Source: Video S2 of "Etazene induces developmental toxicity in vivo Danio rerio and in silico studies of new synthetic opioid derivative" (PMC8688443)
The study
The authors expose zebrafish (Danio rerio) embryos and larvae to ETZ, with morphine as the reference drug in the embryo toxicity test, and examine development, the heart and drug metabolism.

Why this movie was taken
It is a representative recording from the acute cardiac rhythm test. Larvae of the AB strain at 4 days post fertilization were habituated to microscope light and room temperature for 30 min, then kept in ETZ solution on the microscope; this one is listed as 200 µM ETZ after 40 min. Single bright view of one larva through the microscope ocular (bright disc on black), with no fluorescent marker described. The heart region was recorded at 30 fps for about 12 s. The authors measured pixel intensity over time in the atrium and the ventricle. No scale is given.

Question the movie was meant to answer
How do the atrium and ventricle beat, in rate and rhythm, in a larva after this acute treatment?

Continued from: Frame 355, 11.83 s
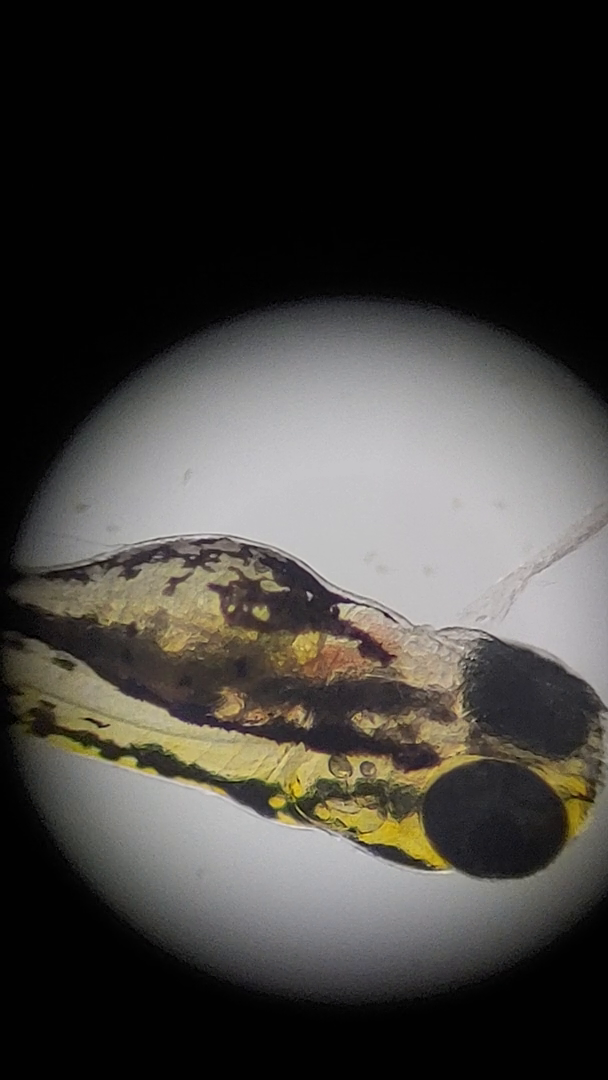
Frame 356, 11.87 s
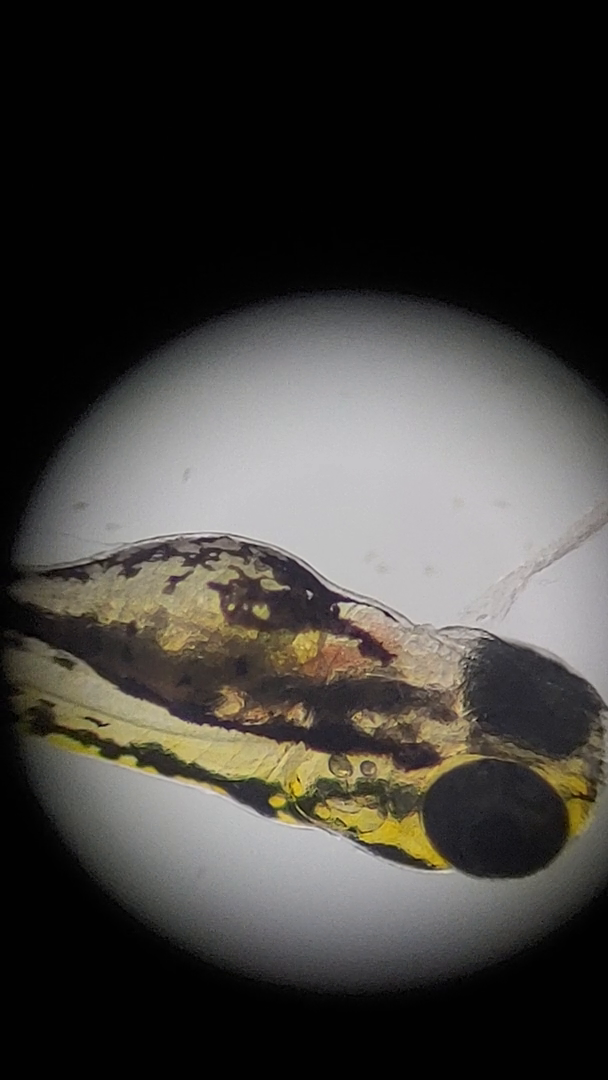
The heart shows no new phase over this 0.04 s. The probable ventricle still holds blood beneath the body wall, and the deep atrial patch stays broadly tinted as venous blood refills the atrium. The somites, eyes and otoliths keep their arrangement, so the trunk muscle is not contracting; the small shifts come from the camera.

About 0.37 s after the atrial contraction at 11.50 s the ventricle is still full, although it was pale at the same stage of the preceding, conducted beat. This matches the earlier dropped beats, in which the ventricle kept its blood until the following atrial contraction. The atrial impulse probably reached a ventricle or canal that was still refractory. A contraction too weak to move visible blood cannot be excluded.

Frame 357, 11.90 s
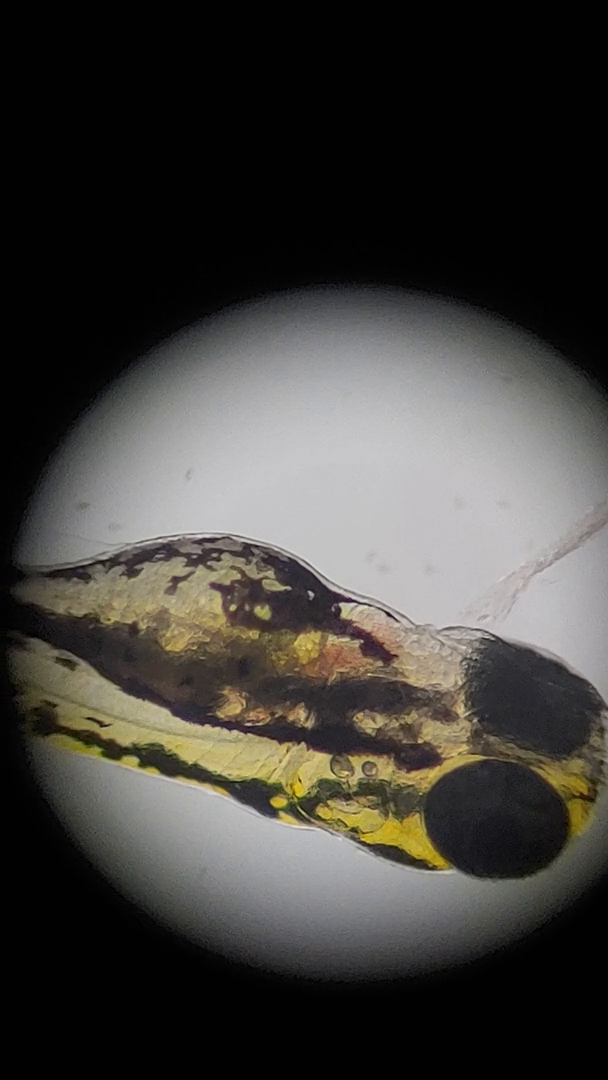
The heart stays in the same phase over this 0.03 s: the probable ventricle still holds blood beneath the body wall, and the atrium remains broadly tinted, close to full again. The somites along the trunk keep their shape and spacing, so the axial muscle is not contracting, and the slight overall shift comes from the camera.

The ventricle has now kept its blood for 0.40 s after the atrial contraction at 11.50 s, as it did after each earlier dropped beat, with no dip that would mark an ejection. The next atrial beat, which should be conducted if the pattern holds, is not seen. The two-to-one coupling is therefore stable to the end of the recording. The view shows what the chambers do, not the membrane voltage, so whether the ventricle or the canal fails to recover in time, and whether etazene acts there directly, stays open.

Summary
The larval heart pumps with two chambers in series: the atrium pushes venous blood into the ventricle, which ejects it to the gills and body. Hemoglobin tint shows blood leaving one chamber as it fills the other. Chamber identities rest on position and on this order of filling.

At the start the ventricle ejects and the atrium fills. The atrium then contracts 17 times between 0.57 and 11.50 s, and a further contraction is just ending as the movie begins. The ventricle ejects nine times, at the start and after the atrial beats at 1.27, 2.64, 4.01, 5.38, 6.75, 8.09, 9.46 and 10.80 s. The beats in between, from 0.57 to 11.50 s, refill the ventricle but are not followed by ejection. After each of them the ventricle stays full until the next atrial beat tops it up and it ejects; the movie ends 0.40 s after the last one, with the ventricle still full. Neither chamber stops.

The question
The movie answers it for this larva. The atrium beats regularly about every 0.68 s, near 88 per minute. The ventricle beats regularly about every 1.36 s, near 44 per minute. In mechanical terms this is a constant two-to-one atrioventricular block with atrial slowing. In the study's control recording, both chambers beat one-to-one at about 130 per minute, taking its frame rate as 30 per second. The difference fits an effect of etazene, but one larva on each side, with no recording before treatment and no temperature shown, cannot prove it. Motion does not report voltage, so a very weak ventricular contraction at the dropped beats cannot be excluded, although no dip in the blood it holds is seen.

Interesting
First, recovery of the ventricle or the atrioventricular canal probably outlasts one atrial interval. Impulses 0.68 s apart are answered only alternately, whereas the control heart answers impulses 0.46 s apart every time. At the dropped beats the ventricle has relaxed enough to fill but does not fire. In other zebrafish work, hERG blockers and other drugs that prolong repolarization cause both slowing and two-to-one block (PMC7844309), and computer models predict that related nitazenes block hERG (PMC11649529). Slow recovery of the canal would look the same. Confidence is high for the alternation and low to moderate for the mechanism. Optical voltage mapping, hERG current recordings and an opioid antagonist would separate the causes.

Second, the pause changes filling. The atrium empties slightly less against a ventricle that is still full, which then takes only a small top-up before ejecting. A fuller stroke may partly offset the halved ventricular rate, but flow still probably falls. No obvious pericardial swelling appears. Confidence is moderate for the filling pattern and low for compensation. Stroke volume and blood-flow speed would test it.

Third, neither trunk nor eyes visibly moved for 12 s, but the control larva was also still. The stillness therefore gives no evidence of opioid sedation. Touch responses and spontaneous eye movements, with and without naloxone, would be needed.

